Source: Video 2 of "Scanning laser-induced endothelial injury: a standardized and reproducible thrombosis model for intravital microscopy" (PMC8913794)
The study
The authors use the 405 nm laser of a confocal microscope to scan and injure a small circle of the vessel wall in mesenteric veins of living, anaesthetised young male C57BL/6 mice, then film clotting at the site. Injected antibodies label fibrin (AlexaFluor-546) and platelets (anti-GPIbβ, DyLight-649).

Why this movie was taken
The caption gives only the video number, so the exact purpose and any drug treatment are unsure. A supplementary note cites a "video 2B" as an example of a stable mesenteric vein; whether this file is that clip is unsure. One panel is shown, with one red channel, probably fibrin; damaged tissue can also autofluoresce in this channel. The yellow circle with a cross is probably the scanned injury region (standard diameter 75 µm). The white bar is unlabelled, about 100 µm if the field is the standard 250 µm. No clock is printed. The 13 frames fit the usual schedule of every 60 s for 7 min, then every 120 s for 10 min, but this is not confirmed.

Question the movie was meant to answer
Does the red signal change over time after the injury, where is it relative to the circle, and does the vessel wall move?

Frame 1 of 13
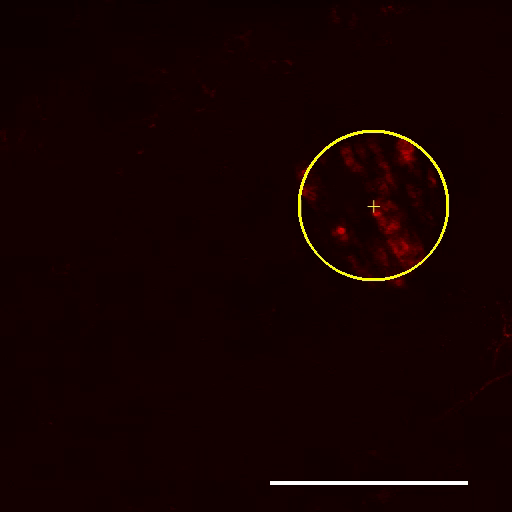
A mesenteric vein carries blood back from the gut inside a thin wall: an endothelial lining on a basement membrane, with sparse smooth muscle and connective tissue outside. Intact endothelium keeps clotting off by releasing nitric oxide and prostacyclin and by supporting thrombomodulin and antithrombin. From other work, injury weakens this control; exposed matrix captures platelets, while tissue factor drives thrombin production, which cuts fibrinogen into fibrin. Flow meanwhile dilutes thrombin and clotting factors. The experiment asks whether a 405 nm laser injury sets off this response, whether it stays local, and whether the wall stays still.

The wall already carries a local mark of injury: patchy, roughly parallel streaks fill part of the probable scan circle, with only small spots just beyond its edge, while most surrounding tissue is dark. The streaks may be early fibrin, but their sharp restriction to the circle fits equally well with autofluorescence from laser-damaged wall cells, and one frame cannot separate them. Their shared direction may follow muscle cells wrapped around the vein, because it lies nearly at right angles to a faint tissue border that could be the vein's edge; the vessel axis itself is not marked. Faint threads and specks far from the injury are probably connective-tissue fibres or background. Platelets are not shown, so their part cannot be judged, and growth or wall movement needs later frames.

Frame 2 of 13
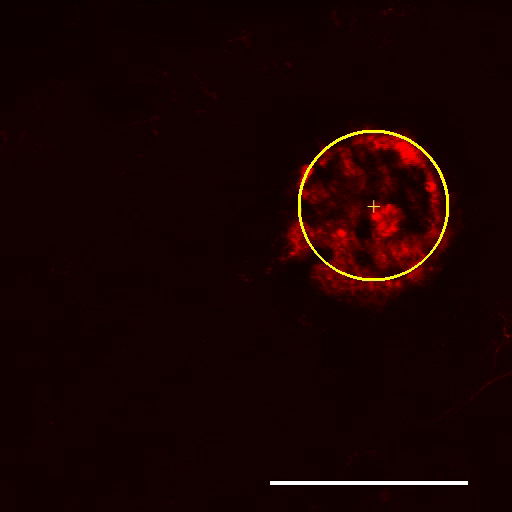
The injured wall is now probably clotting: new labelled material, most likely fibrin, has built up within one frame interval (about a minute if the usual schedule applies). It forms a patchy meshwork between the earlier streaks and a stronger band along much of the injury border. It also spills roughly 10–15 µm past the circle on one side, with a short tail nearby. Autofluorescence from scanned cells should not spread this way, so fibrin gains weight, although the original patches may still be partly damaged tissue.

The strong border may mark damaged but surviving cells exposing tissue factor and procoagulant lipid, where thrombin forms fastest. The lopsided spread may reflect flow carrying thrombin and fibrin downstream, but flow direction is not shown. Dark gaps could hold unlabelled platelets or blood cells that exclude fibrin.

Several original patches and the distant fibres keep their places, so the wall has barely shifted sideways; a small focus change remains possible.

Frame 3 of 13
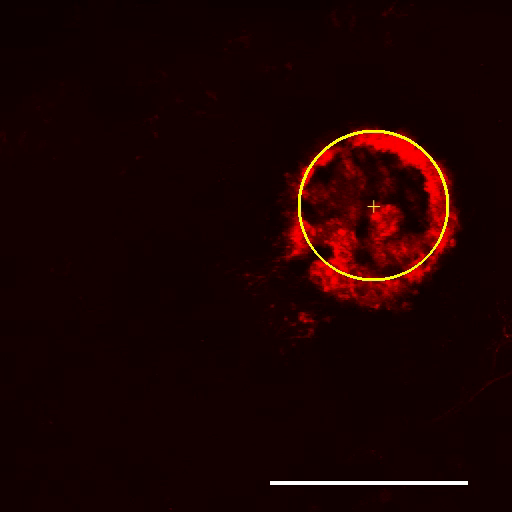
Fibrin is probably building up fastest at the edge of the injury. Over this interval the border band thickens into an almost continuous crescent, roughly 10–15 µm wide on its strongest side, while the central clump and the dark gaps beside it hardly change. This uneven gain argues further against autofluorescence as the main source. Perhaps damaged but living border cells supply tissue factor and procoagulant membrane, while the laser destroyed that activity in the centre. Alternatively, packed platelets, unlabelled here, could keep fibrin or its antibody out of the core. The strongest part of the crescent looks saturated, so its gain is underestimated.

The overspill gains signal but its outer limit barely advances, so this fibrin is mainly getting denser, perhaps because flow and antithrombin limit thrombin's reach. A separate patch about 30 µm beyond the circle, barely detectable before, also strengthens; it may be fibrin forming on, or caught by, nearby wall.

The central clump and distant fibre stay in place, so the wall shows no clear sideways movement.

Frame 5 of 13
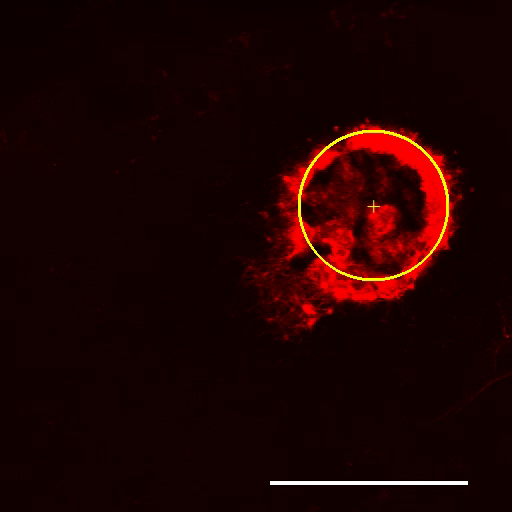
Fibrin is probably still polymerising around the injury, now building outward as an open network as well as thickening the border. The crescent has become a nearly closed ring with a spiky outer fringe, while fine threads fill the gap to the formerly separate patch, joining it to the main clot in a mesh reaching about 40 µm past the circle. Such threads look like fibrin fibres rather than damaged-cell autofluorescence. The lopsided mesh fits downstream transport of thrombin and fibrin, although flow is still not shown.

The core gains little, so whatever excludes or fails to form fibrin there persists.

On the side nearest the mesh, the clot's diffuse outer edge draws in by roughly 4–5 µm as it densifies, and the strong spot in the patch shifts similarly toward the injury. Platelets may be pulling on the fibrin, though flow or a local focus change could do this. The distant fibre stays put, so the vein as a whole has not clearly moved.

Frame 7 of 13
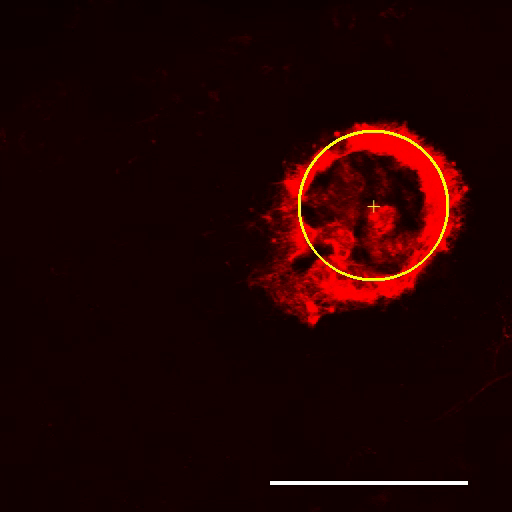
The clot is probably contracting while fibrin keeps accumulating around it. The loose mesh pulls back toward the injury, its reach past the circle falling from roughly 41 to 36 µm, and it becomes denser. Small fibrin spots on other sides also move inward by about 2–3 µm, and one joins the fringe. Pulling from several sides fits platelet-driven contraction better than one-way flow: from other work, platelets grip fibrin through αIIbβ3 (PMC5636895) and pull on it with actomyosin (PMC10449797). Platelets are not shown, so this remains a guess. The bright knot inside the mesh moves in by only about 1.5 µm, less than the mesh edge, so some outer mesh may also have lysed or left the focal plane.

The ring's hairy outer fringe fills in, especially on the side opposite the mesh, so some polymerisation probably continues. Its saturated band hides further gain. Inside, the clump and dark gaps hardly change, so the core still resists filling.

Those inner landmarks and the distant fibre keep their places, so the movement belongs to the clot's edges and the vessel wall shows no clear sideways shift.

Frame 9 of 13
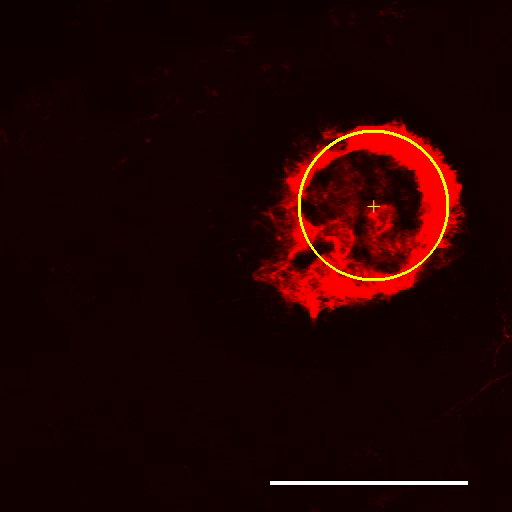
The clot is probably condensing more than spreading, while fibrin still forms or is caught at its edge. The mesh becomes clearly denser, its threads bundle and its outer margin hollows between pointed tips, like a net under tension. Its reach past the circle falls from about 36 to 33 µm, and the bright knot inside it moves in by about 2 µm. The densest gain comes later, which suggests added fibrin or antibody as well as compaction. Small spots on the opposite side also merge into the ring, about 2–3 µm inward, which still favours a pull over one-way flow, though platelets remain unseen.

Faint new wisps appear beyond the ring on two sides, so some polymerisation, or capture of fibrin from the blood, probably continues; they are too weak to show a new growth direction.

The core stays poorly filled. Late in the interval its central clump even dims by about 15%, and part of the surrounding core and one stretch of the ring's inner edge dim with it, while the opposite inner edge gains. That uneven change fits a slight tilt or depth shift better than fibrin loss, although local loss is possible. Inner landmarks and the distant fibre hold position to within about 0.5 µm, so the wall again shows no clear sideways movement.

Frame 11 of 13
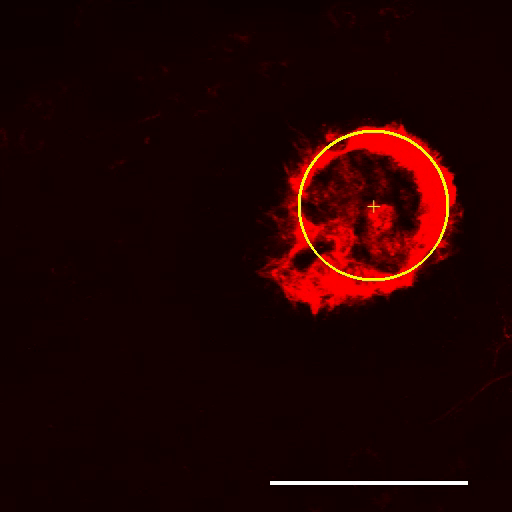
The clot is probably still tightening, while the inner zone beside the ring brightens a little. Mostly early in the interval, the mesh tips and the ring's outer edge on the opposite side draw in by about 2–3 µm, leaving the mesh roughly 30 µm past the circle. The bright knot inside the mesh moves in by about 2 µm, so the mesh itself is being displaced rather than only losing its edge. Inward movement from opposing sides again fits contraction, and the mesh packs into a more solid band.

Inside, the central clump only regains the brightness it had before its late dimming, so it shows no net gain of fibrin. The tissue between clump and ring, and the dark crescent beside the ring, do brighten modestly, again mostly early. Thrombin, fibrinogen or antibody may be slowly seeping inward, although the deepest gaps stay dark.

Longer wisps then appear along one side of the ring. They may be new fibrin, but faint outlines far away also sharpen, pointing to a small focus shift that could reveal existing threads and explain part of the core's change. The wall shows no clear sideways movement, though slight movement in depth is possible.

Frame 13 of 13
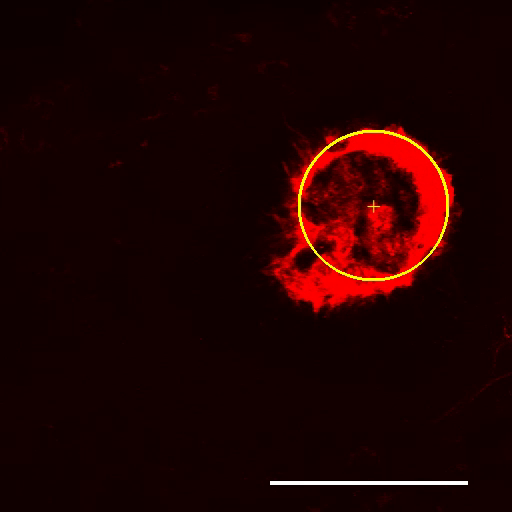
Contraction of the clot has probably almost stopped, with no sign of net fibrin gain. The tip of the mesh lies about 2–3 µm closer to the injury, roughly 27 µm past the circle, and the ring's opposite edge draws in by about 1 µm while its loose fringe thins. The bright knot inside the mesh moves by only about 0.6 µm, however, so most of this edge loss is probably trimming by local lysis or loss of focus, with platelet pulling a smaller part.

The central clump does not brighten further. The dark crescent and the zone beside the ring gain slightly, but in one step, when the outer fringe shrinks and the distant fibre briefly fades. That shared timing points to a focus change more than to slow inward seepage. A thin thread beyond the ring becomes clearer, which for the same reason is weak evidence for new fibrin.

Over the movie, the probable fibrin thus grows at the injury border, spreads lopsidedly, then compacts and persists without obvious embolism or wholesale dissolution. The knot in the mesh travels about 11 µm toward the injury between frames 3 and 13, nearly half of it by frame 5, so the pull begins while the mesh is still forming. The wall shows no clear sideways movement, although small depth shifts remain possible.

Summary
Intact endothelium keeps clotting in check; from other work, injury exposes matrix and tissue factor, so thrombin forms and converts fibrinogen to fibrin, while flow and antithrombin limit its reach. Times assume the usual schedule, with frame 1 at 0 min. At first, the vein wall carries only patchy signal inside the scan circle, either early fibrin or autofluorescence from damaged tissue. By about 1–2 min (frames 2–3), probable fibrin builds a border band and spills past one side. By about 4 min (frame 5), the band is a nearly closed ring, and an open mesh joins it to a separate patch. From about 4 to 17 min (frames 5–13), the mesh draws in and densifies, its reach past the circle falling from roughly 41 to 27 µm. A bright knot in the mesh already moves inward from about 2 min, so pulling overlaps with growth; it has nearly stopped by 17 min. Platelet contraction is the likely cause, although platelets are not shown. The core gains little. The clot persists without obvious embolism or wholesale dissolution.

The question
Does the signal change? Clearly yes: it rises steeply between frames 1 and 3, extends outward by frame 5, levels off by about frame 8 and falls slightly (about 6%) by frame 13 while the clot compacts. Saturation hides how long the ring keeps gaining fibrin.

Where is it? Clearly, it is concentrated along the injury border, with a lopsided extension outside the circle and a poorly filled core (frames 3–13).

Does the wall move? Only partly answered: a distant fibre stays within about 0.5 µm, faint specks on the other side of the field shift by about 1 µm at most after frame 7, and core landmarks shift by about 1.5 µm while the clot builds (frames 3–5), then hold. There is thus no clear sideways movement of the vein. Uneven dimming of the core (frame 9) and a brief fading of the fibre (frame 12) suggest small depth shifts. The wall's elastic fibres, which would report this better, are not shown as a separate channel.

Overall, the movie answers the question partly. Fibrin identity, flow, platelets and any treatment remain unconfirmed, and there is no uninjured control.

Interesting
1. Fibrin favours the injury border, and the ring's inner edge creeps inward by roughly 3–5 µm between frames 3 and 13, though saturation may exaggerate this. Surviving border cells may supply procoagulant activity: in laser-injured arterioles, phosphatidylserine appeared on the vessel wall rather than in the platelet aggregate (PMC10231993). Packed platelets could instead exclude fibrin from the core, yet other intravital work places fibrin in the thrombus centre (PMC3562181). The pattern is clear; the cause is not. Test with the platelet channel, z-stacks, and annexin V or tissue-factor labelling.

2. A bright knot inside the mesh moves about 11 µm toward the injury (frames 3–13), fast at first and then slowing, while core landmarks stay within about 0.5 µm from frame 7. This suggests contraction of a clot anchored to the wall. I am confident that the mesh retracts, since edge loss alone would not carry a landmark inward, and moderately confident of platelet contraction; lysis or focus loss probably adds to the late retreat of the edge. Test with blebbistatin, platelet depletion, an antifibrinolytic and faster volume imaging.

3. A gap about 10 µm wide persists between ring and mesh, becoming rounder (frames 7–13). It may hold a leukocyte or platelet clump, or be an unfilled pore. Its persistence is clear; its contents are a guess. Test with Ly6G and GPIbβ labelling, or electron microscopy of the same site.

